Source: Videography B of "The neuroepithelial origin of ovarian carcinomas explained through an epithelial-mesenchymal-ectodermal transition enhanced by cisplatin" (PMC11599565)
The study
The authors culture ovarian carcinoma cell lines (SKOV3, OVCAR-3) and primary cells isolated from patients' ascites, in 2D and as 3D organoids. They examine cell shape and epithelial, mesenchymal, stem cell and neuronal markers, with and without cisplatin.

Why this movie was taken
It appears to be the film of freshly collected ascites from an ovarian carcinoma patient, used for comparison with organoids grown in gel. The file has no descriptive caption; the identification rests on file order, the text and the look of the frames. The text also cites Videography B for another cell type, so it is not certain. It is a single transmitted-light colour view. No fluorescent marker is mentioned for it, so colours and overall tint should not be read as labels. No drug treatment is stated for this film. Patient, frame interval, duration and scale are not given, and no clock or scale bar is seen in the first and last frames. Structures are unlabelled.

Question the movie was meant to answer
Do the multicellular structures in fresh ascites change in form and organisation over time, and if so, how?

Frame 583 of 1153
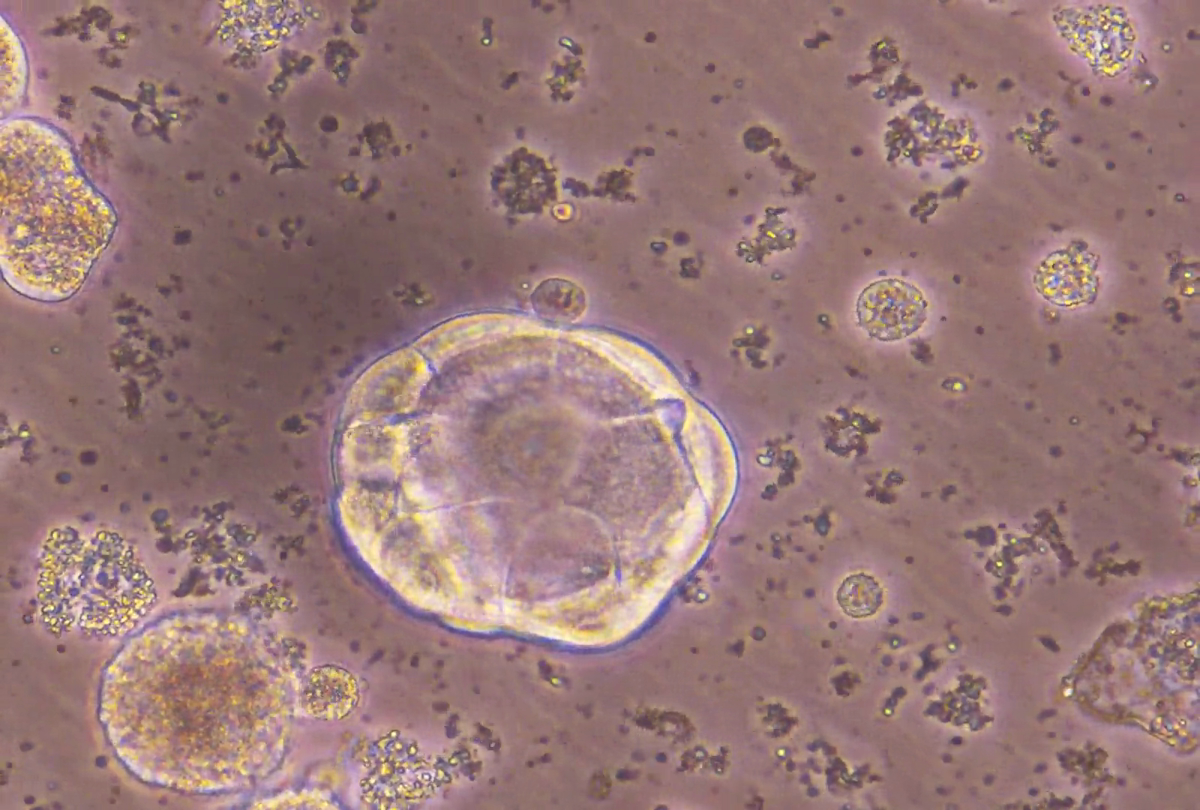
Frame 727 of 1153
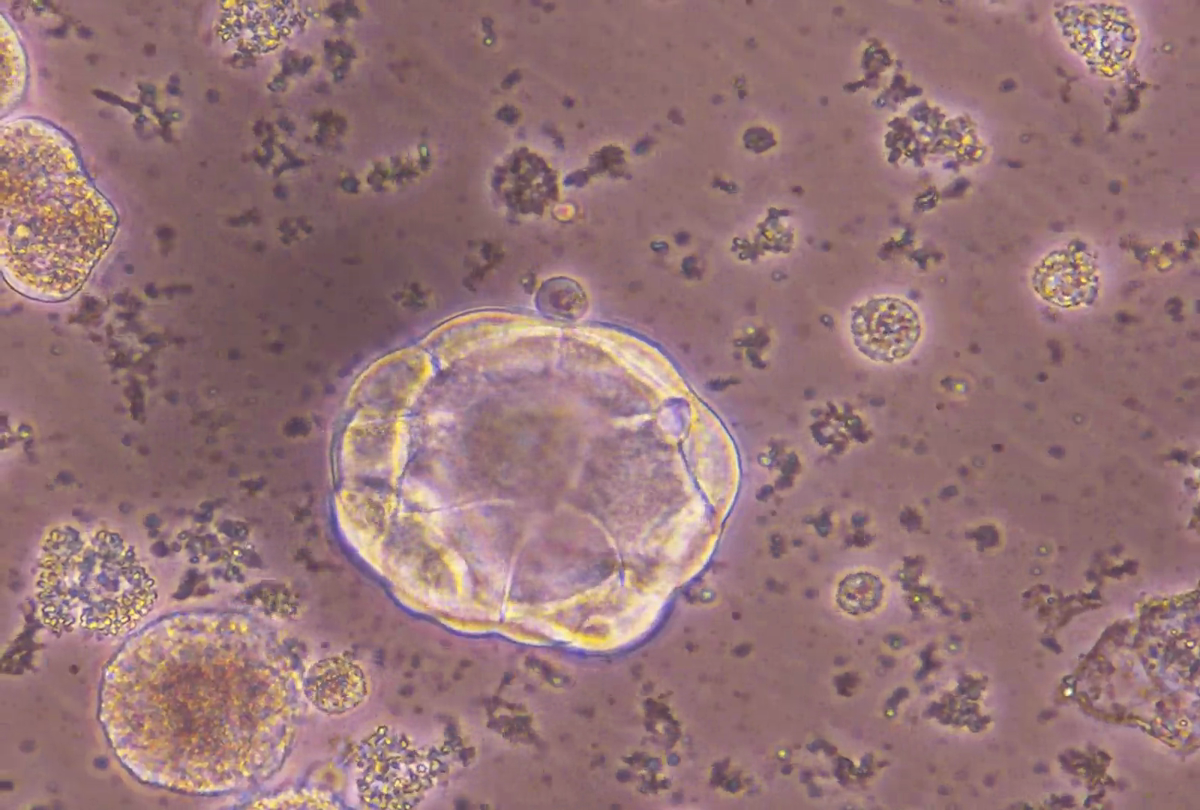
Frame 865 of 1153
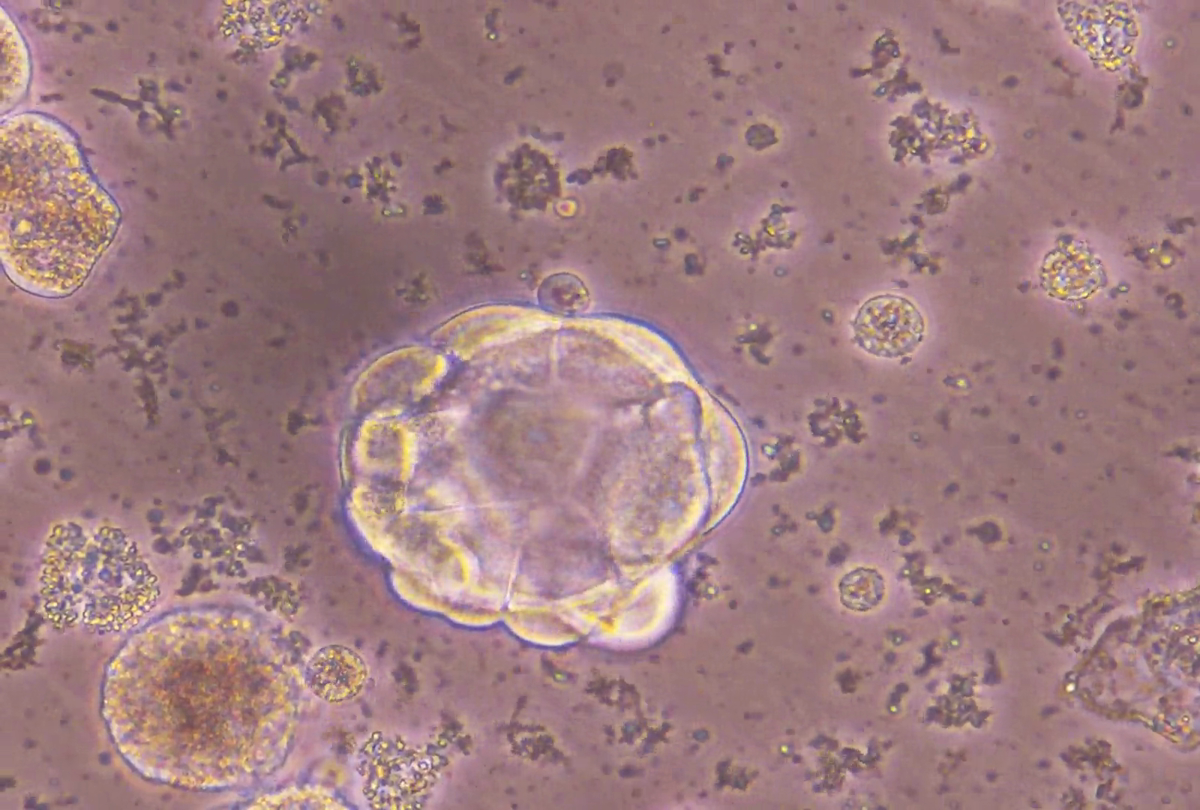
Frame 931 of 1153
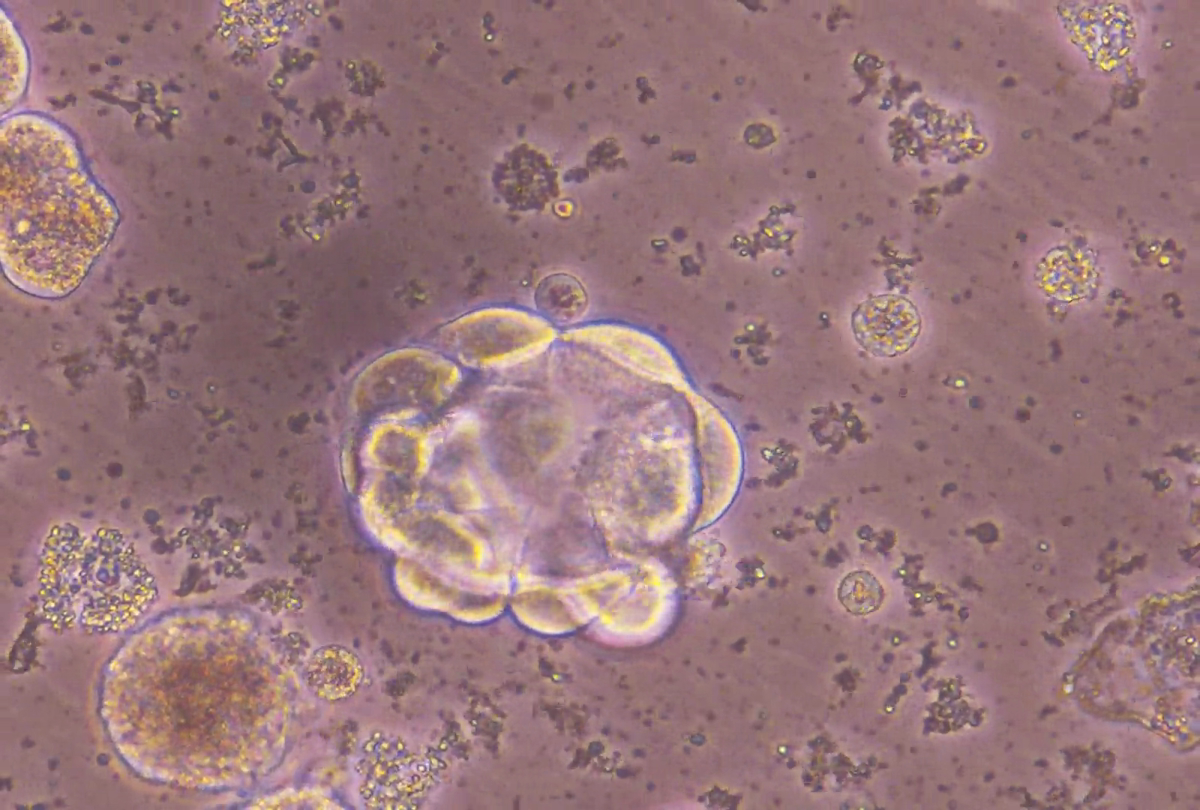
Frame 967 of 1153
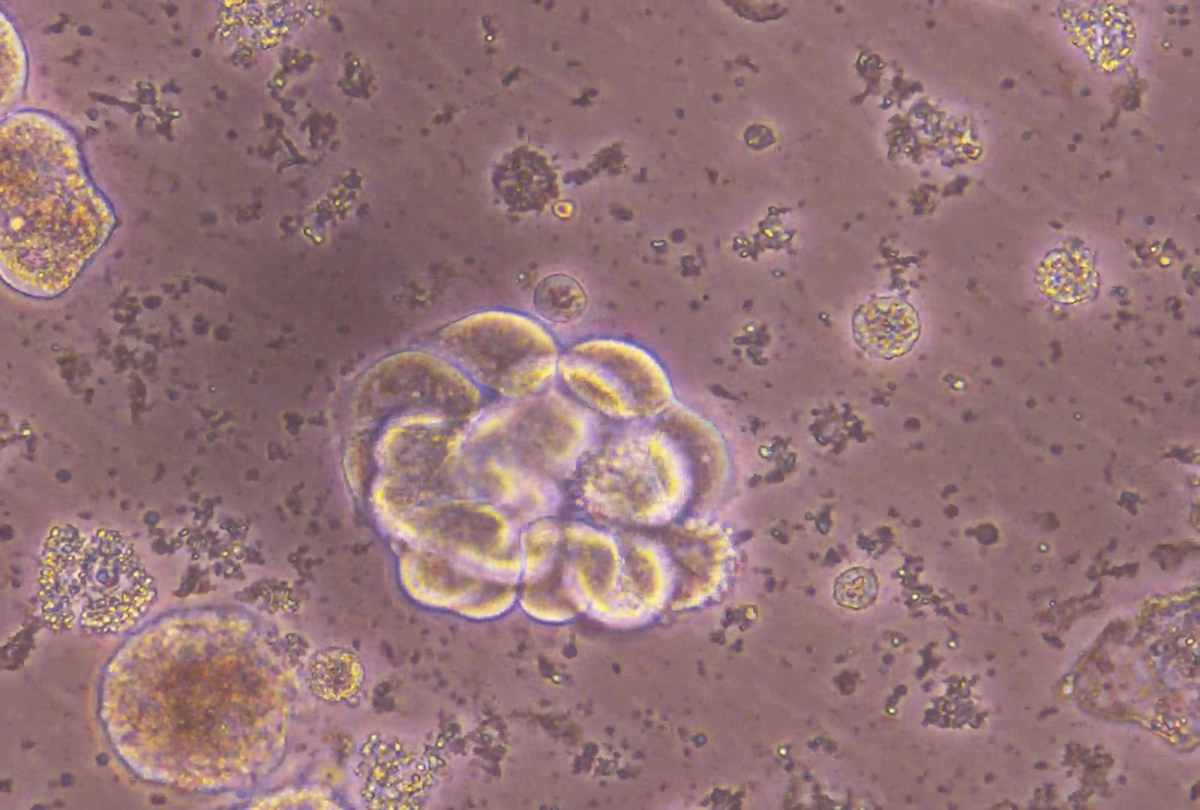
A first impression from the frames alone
Wall cells dome outward before the cavity is lost, so the collapse has a slow phase and a fast phase. Seen: from about 659 the lower envelope becomes lobed, and by 865-922 most wall cells are domed with deep notches between them. The pale cavity and overall width stay nearly unchanged through this phase. Most of the cavity is then lost over a few image steps (931-967), and the wall cells become thick and plump inward. Established: losing pressure first would let a stretched shell shrink and its cells thicken, whereas higher cortical tension or weaker cell-cell adhesion makes each free surface round up while the cavity is still full. Inference: the order suggests that cell mechanics or adhesion changed first and leakage came second. That differs from a purely pump-and-leak cavity cycle. The collapse itself is already in the notes; the new point is the order and its causal meaning. Temperature, pH or evaporation stress during filming could be the trigger and cannot be excluded.

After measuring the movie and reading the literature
Cyst wall notches before its cavity visibly shrinks
In the one hollow cell cluster filmed from a patient's fluid, the outer wall notched deeply at one spot while the cavity outline was still nearly full size, a grainy cell appeared outside that spot, and the cavity then shrank ever faster while other wall cells rounded up.

The causal claim cannot be tested here: the film has no tracer, no height information, no tension or adhesion marker, and only one cyst (1 of 1, one collapse). No other movie of the paper shows a hollow cyst (0 of 4).

The first reader saw wall cells dome outward while the cavity stayed full, then a fast collapse. Part of this holds. The film has 193 distinct images; focus jumps at frame 349, so I measured the later part after registration. Projected cavity area stays within 2% of baseline to about frame 871, while the outline is clearly notched by 829-859 in two contour methods and in kymographs. But the early doming does not involve the whole wall. Of seven notches, three cross threshold before the cavity's formal onset at 883: a shallow one at 691, a deep one at lower right at 811, and the bottom one at 865, when loss is already starting. Three follow at 901-919 and one never does. The cavity has lost about 15% by 919, so it is not unchanged through 922. Loss accelerates continuously with a step up at 931-949.

At lower right the wall thins between a bulging cell and an inward-rounding granular cell. Granular material lies outside from about 907-919 and is a blebbing cell by 943, as the fastest collapse begins. Wall area in section then rises from about 46,000 at 859 to 60,000 square pixels at 955.

I favour local wall weakening followed by emptying, at less than even odds. Several measurements cut against it. The western inner wall moves inward from 799, before the deep notch; the inner wall beside that notch moves in last, at 931; weak lobing elsewhere appears from 745-763; and cavity loss starts before material is seen outside. Equally, the early general lobing that would favour a global mechanical change is no larger than drift in one loosely traced solid neighbour. Hidden early pressure loss, cell death and filming stress remain open.

The paper says only that cystic formations differentiate to solid clusters, and Fig. 2 shows no such sequence. Lumen collapse in ovarian cancer spheroids is already described, with fluid loss and junction and shape changes (PMC12590526) and with patient lumen fluctuation and matrix-dependent return to a grape-like form (PMC8358442). What is left is the local order of events in one patient cyst. Luminal dextran, z-stacks and an E-cadherin reporter in several cysts, under controlled temperature, carbon dioxide and osmolarity, would test it.

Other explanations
(a) Broad change in cortical tension or adhesion first, leak second (the reader's reading; about 0.25). For: solidity falls from 709; hull deficit rises outside SE from 745, and outside SE, S and SW from 763; SW notch from 691. Against: solidity change before about 800 is no larger than drift in the control; 3 of 7 notches deepen only after the cavity onset.
(b) Pressure or volume falls early but is hidden in projection, e.g. by flattening, and relaxed cells dome passively (about 0.2). For: slight outer widening and western inner wall moving in from 799. Against: no direct sign of height change, projected cavity area flat to about 847; widening also within control noise.
(c) Death or extrusion of one cell as the primary event, leaving the wall weakened (about 0.1, overlaps with the best fit). For: blebbing cell and later particles. Against: identity and viability unknown.
(d) Filming stress (temperature, pH, evaporation, light) as trigger: compatible with all; cannot be excluded. One traced solid neighbour keeps its size within 2%.
(e) Focus or tracking artefact for the main sequence (under 0.05): two contour methods, kymographs and the eye agree on the SE notch and the collapse. The exact onset could be shifted by the small sharpness change at 859-889.

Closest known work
Nearest: PMC12590526 (opened, passages). OVCAR-3 hollow 'blastuloids' collapse partly to completely and recover; fluorescein shows loss of lumen fluid at collapse; E-cadherin-GFP shows columnar cells in collapse and squamous cells in expansion; junction destabilisation is among the causes proposed, and basic pH drives blastuloid to moruloid. Same: collapse with cell thickening, junctions and pH implicated. Differs: patient cyst, no recovery within the film, one deep local notch and a cell outside it. Passages read give no notch-before-cavity timing.
PMC8358442 (opened): patient ascites blastuloids with fluctuating lumens (Video S3); collagenase causes gradual lumen loss and return to a grape-like outline. Same: smooth hollow to grape-like. Differs: enzyme treatment for the conversion; no notch/lumen order in passages read.
PMC11949850 (opened, passages): matrix coat and E-cadherin support the lumen; debridement or knockdown reduces it. No spontaneous sequence in passages read.
PMC8460836 and PMC12238380: seen in search only, not opened; lumen shape set by pressure and cell mechanics.
Left as new: only the order of local notch, area loss and cell appearance in one patient cyst.

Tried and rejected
Background-texture score at the notch as a debris clock: dominated by drifting particles. First full-stack load failed for memory. Frames 1-343 not measured: different focus. The control trace was loose, cropped at one edge and partly caught debris, so it serves only as a noise bound; a better control and an independent hand retrace were not run, the call budget being spent. Polar trace is unreliable at SE after about 907, where it follows the emerging cell; SE notch depth therefore appears to fall from 23.2 px at 877 to 9.9 at 931.

